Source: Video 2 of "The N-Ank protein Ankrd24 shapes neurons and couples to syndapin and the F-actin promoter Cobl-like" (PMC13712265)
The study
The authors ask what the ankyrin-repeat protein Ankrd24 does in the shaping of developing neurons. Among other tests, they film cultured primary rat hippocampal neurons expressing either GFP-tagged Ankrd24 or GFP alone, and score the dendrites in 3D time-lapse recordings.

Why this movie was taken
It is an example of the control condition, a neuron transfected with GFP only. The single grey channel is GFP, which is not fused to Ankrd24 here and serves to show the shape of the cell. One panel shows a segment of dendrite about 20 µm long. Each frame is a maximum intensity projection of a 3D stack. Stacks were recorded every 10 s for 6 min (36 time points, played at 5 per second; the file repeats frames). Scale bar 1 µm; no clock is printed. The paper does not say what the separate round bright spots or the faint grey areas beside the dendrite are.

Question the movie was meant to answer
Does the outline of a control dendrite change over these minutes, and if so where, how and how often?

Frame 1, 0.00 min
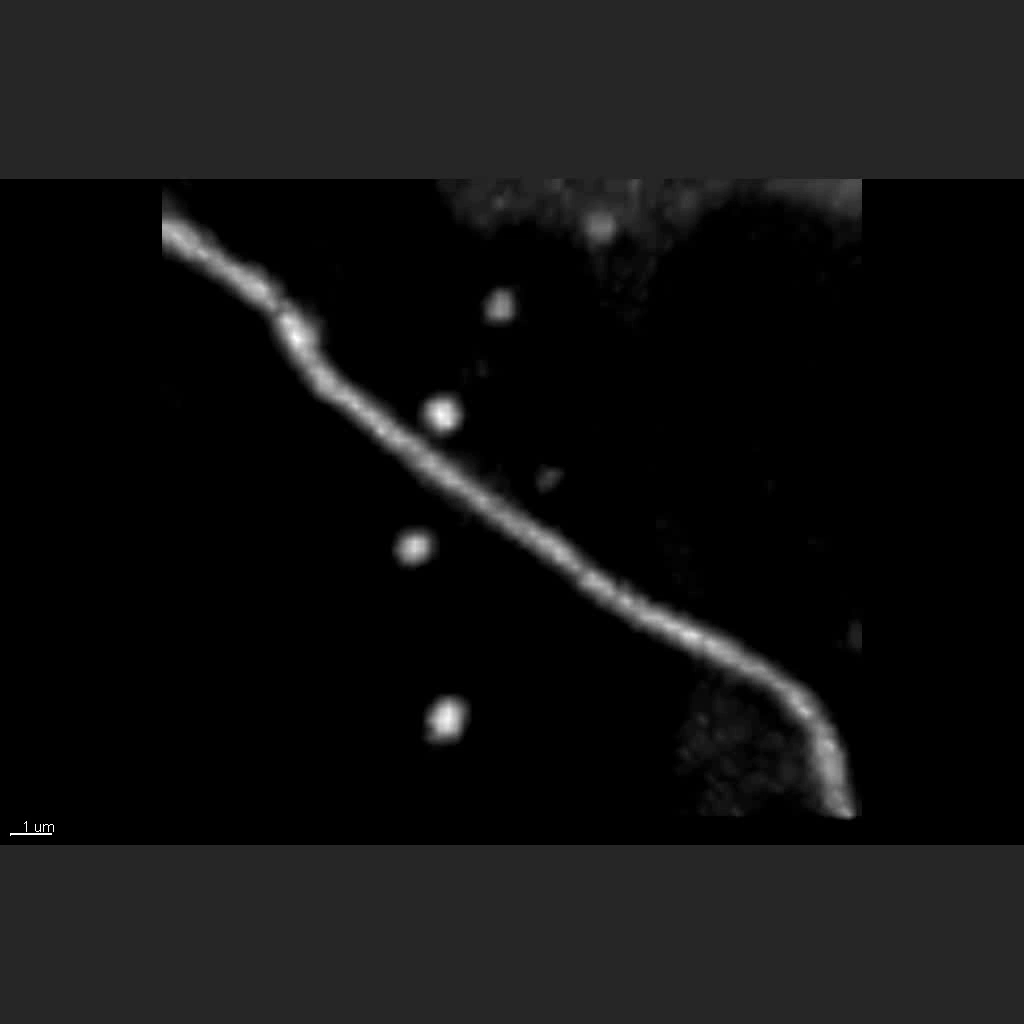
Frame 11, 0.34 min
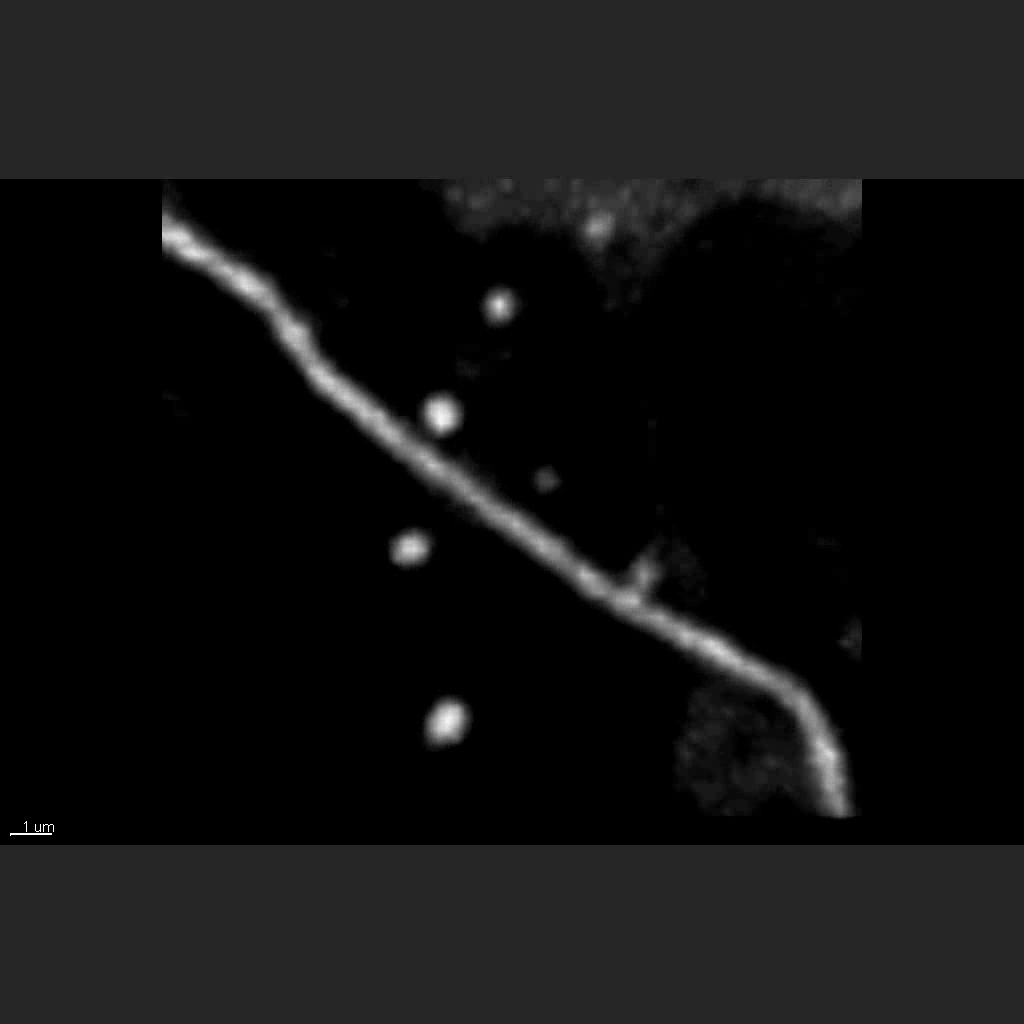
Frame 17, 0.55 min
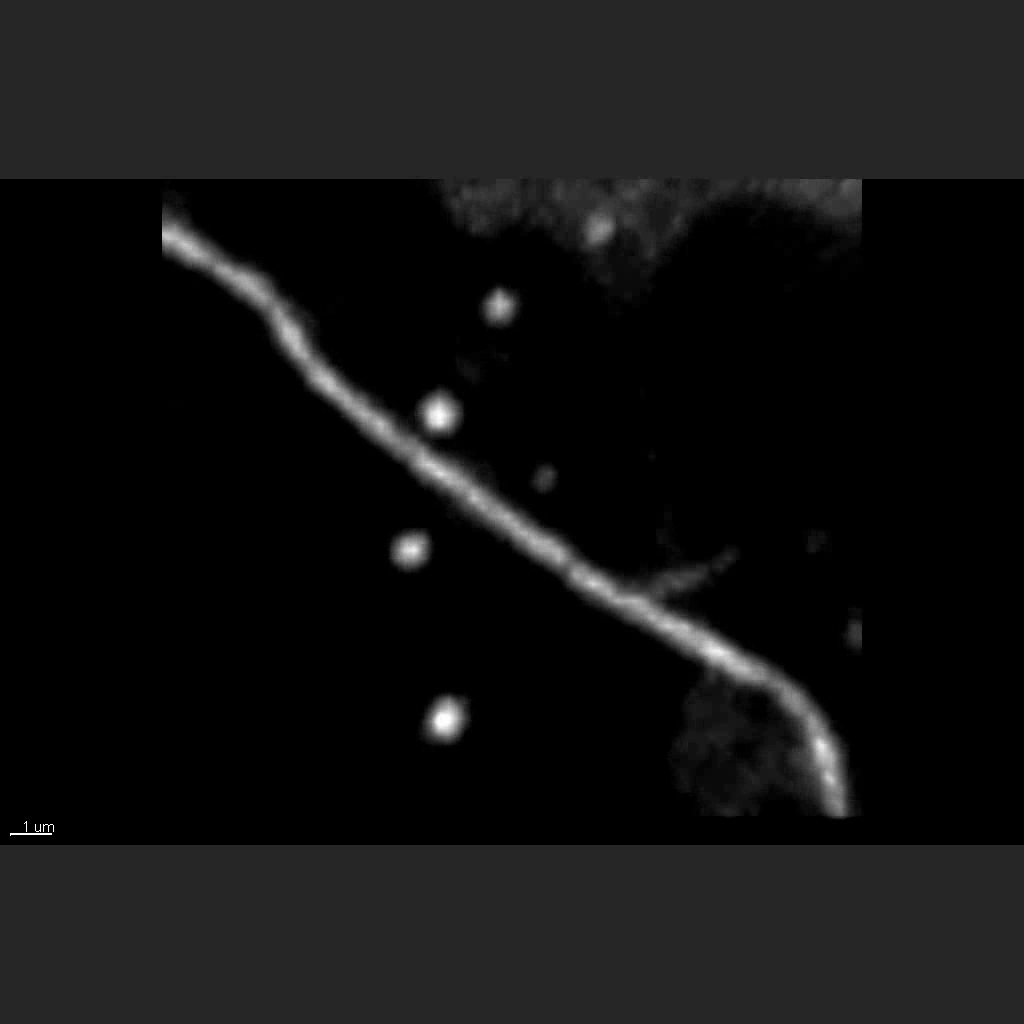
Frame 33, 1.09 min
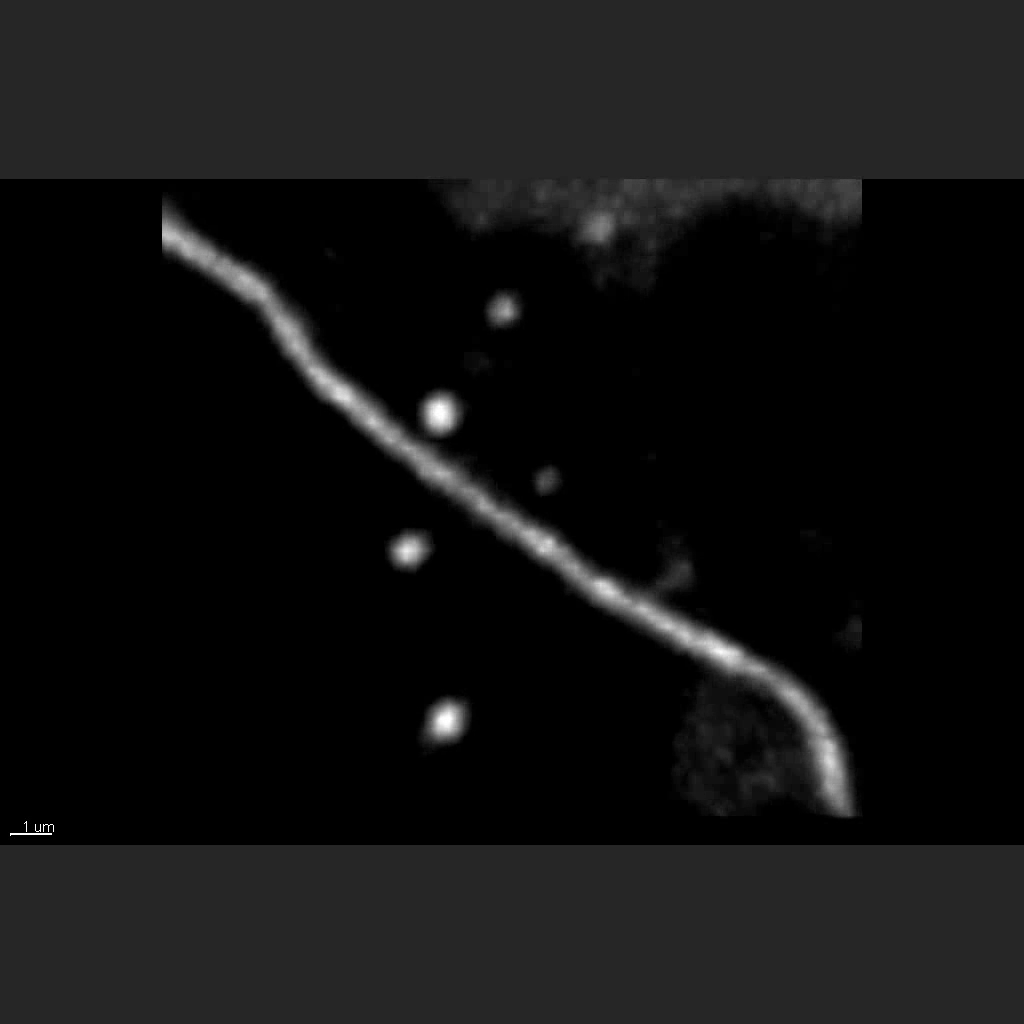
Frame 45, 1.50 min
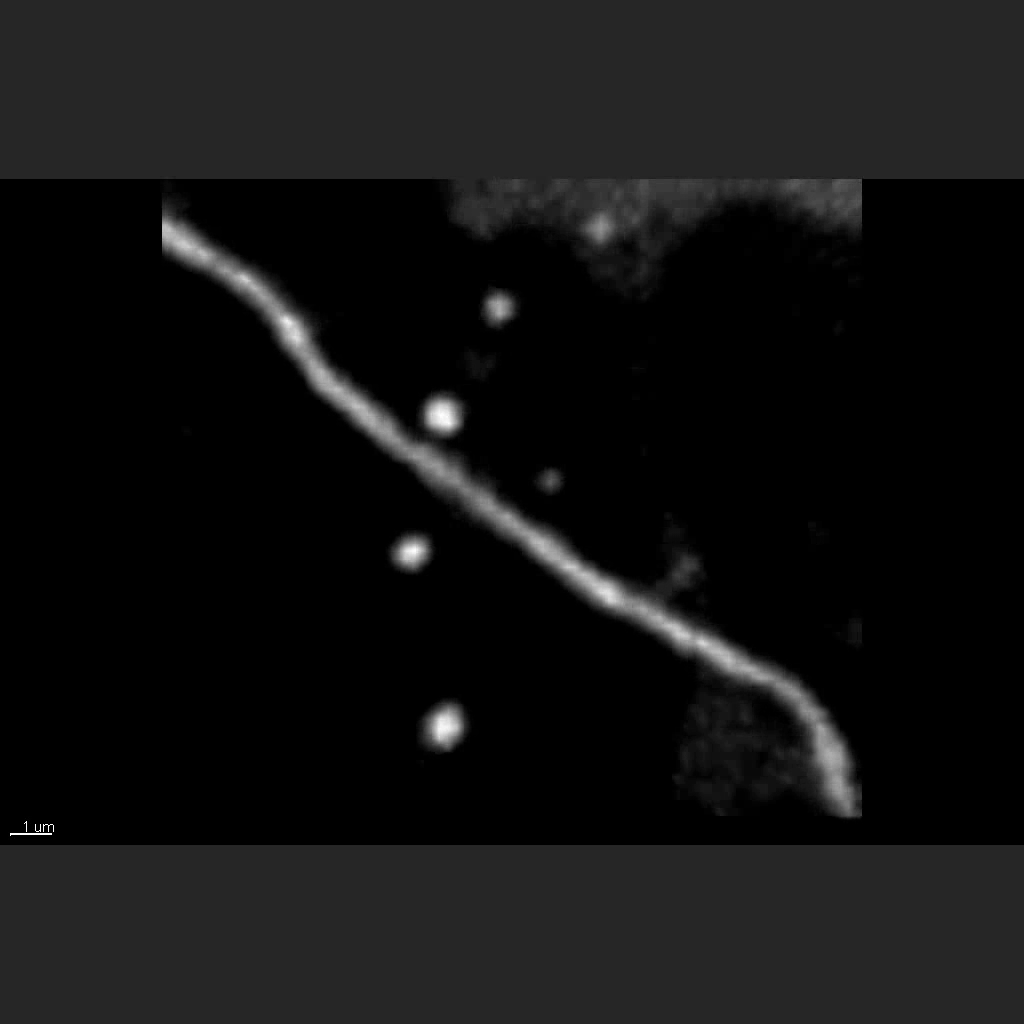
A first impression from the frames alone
A pre-existing faint straight strand lands where the only lasting filopodium forms, and becomes clearer with time. Seen: speckled traces of a thin line face the dendrite here at 0.00-0.17 min, before any filopodium. From about 3.2 min, and clearly from 4.5 to 6.0 min, it is a nearly continuous straight line to a cusp in the edge of the grey area. Its path stays fixed while the filopodium swings, and the shaft does not brighten in parallel. Inference: the cusp with concave edges on each side looks like the anchor of a taut retraction fibre or tether from the neighbouring cell, so the neighbour may be mechanically linked to the dendrite at this point. If so, the single active site may be placed by contact or pull rather than arising at random, and this 'control' would not be purely spontaneous probing. Alternatives are an extremely thin process of this dendrite that is filling with GFP, a crossing axon, or a strand drifting into the imaged depth.

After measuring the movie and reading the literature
A faint neighbouring strand passes near a filopodium
In one film of a control nerve-cell branch, a very faint thread that seems to belong to a dim neighbouring structure is there before the branch sprouts its one lasting finger, but the finger starts about one micrometre to the side of the thread, and nothing measured shows that the thread pulls on it or causes it.

The claim that needs depth, a label in the neighbour, a cut, or many dendrites, namely that this filopodium was placed by a pull, cannot be tested here. There is one strand, one filopodium, one dendrite, one movie.

The strand exists. Averaged images show a thin straight line, about 5 um long, from the pointed edge of the upper grey area to a dim wedge beside the dendrite, with nothing in parallel windows. The wedge is clear before any filopodium; the line itself is then only marginal against random lines. Later it brightens about fivefold in display units while the shaft hardly changes.

Two parts of the first reading need correction. The brightening is shared by the upper grey area and its cusp, about 1.5-fold, and the display cuts dim values to black, so a modest change in the neighbour's brightness or focus could make a near-threshold line emerge. This supports the neighbour as owner. And the strand does not land at the filopodium: its extension meets the shaft 0.9-1.2 um from the base, with a gap at birth. The wedge lines up across the shaft with the lower grey patch, so I infer a bridge of one dim, flat cell passing over or under the dendrite. Against this, the lower patch dims while the upper area brightens, and depth is unseen.

Nothing measured points to pull. The shaft near the crossing drifts about 0.1 um away from the strand's side, the cusp does not clearly recoil, and the filopodium swings without the strand moving. Smaller pulls are not excluded.

A contact cue without pull remains open. In its favour, the filopodium later leans about 0.3 um toward the strand's side. Against it, of two dim contacts along 17.8 um, only one has a filopodium nearby; the lower patch, the longer contact, has none. By chance a site would lie within 1 um of the strand about one time in nine, or of either contact about one time in three, and this pair was picked after looking.

Video 3 shows no such strand in the window where an injected fainter line was detected, but it labels another protein. No second GFP-only movie exists.

The source paper counts the event as one branch induction and, in what I could read, says nothing of the strand; the Fig. 4 source data show only blots. Long astroglial filopodia reaching dendrites, and a possible pull, are published (PMC5233417). What is left is a single live example, cause unknown.

Users should note that both neuron films hold 89 distinct images, not 36.

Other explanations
1. Taut tether that pulls the dendrite and seeds the filopodium (7%). For: straight, cusp with concave sides, present beforehand. Against: base 0.9-1.2 um off the line; shaft at x=640-680 moves 4-5 px (about 0.1 um) AWAY from the strand's side, as it does at x=740, while x=500-560 ends within 1 px of its start; no clear cusp recoil; strand position unrelated to filopodium angle (rho 0.12, p 0.30, n 79). A pull below about 0.1 um is not excluded.
2. Contact cue without pull (15-20%). For: wedge first; tip overlaps it in projection; the filopodium's bright pixels shift toward the strand's side, mean x 671-681 early to 660-664 late, also at a stricter threshold. This shift is in favour, though small (about 0.3 um), and the filopodium also shortens. Against: 1 of 2 dim contacts has a filopodium nearby; the longer contact, the lower patch, has none.
3. Very thin process of this dendrite filling with GFP (5%). Against: present before the filopodium, base separate, does not follow the shaft.
4. Crossing axon (10%). For: thin, straight. Against: merges into the cusp and brightens with it.
5. Focus drift or display clipping. Likely part of the brightening, not of the existence. For: cusp and grey area rise together, spots and shaft drift by several px, clipped floor. Against as sole cause: wedge and strand traces are there early.

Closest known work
Nearest: PMC5233417 (opened). Cultured hippocampal neurons with astroglia: more dendritic filopodia point toward glia than away; long thin astroglial filopodia reach neurons; the authors suggest contacts may guide or even pull dendrites. Same: thin neighbour extensions meeting dendrites, and the pull idea. Left as new: only the time order in one live example, a strand traceable before a filopodium; here the neighbour's type is unknown and cause is untested.
PMC3788765 (opened): EGFP dendrites with repetitive, transient filopodia that contact each other. Different: dendrite-dendrite contacts.
PMC4381785 (opened): dendritic filopodia seeded at actin patches with internal myosin II pull, limited by ArhGAP44. Different: no neighbour tether.
PMC3162601 (not opened, abstract opening only): local myosin IIB loss gives filopodia-like protrusions.

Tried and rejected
Noise or compression as source of the strand: rejected, parallel windows empty. Frame blending: rejected. Tension signs (shaft displacement, cusp recoil, angle coupling): none found, without a positive control for a pull. Early-frame line test: only marginal. Second filopodium at the lower patch: none. My earlier remark about another dim contact near x 440-480 is withdrawn: it was not measured, and the census shows nothing above 20 there beyond the round spot's edge. Strand in Video 3: none, sensitivity checked by injection in one window. One script failed and was rerun. Literature searches for tether-induced dendritic filopodia gave no direct match.

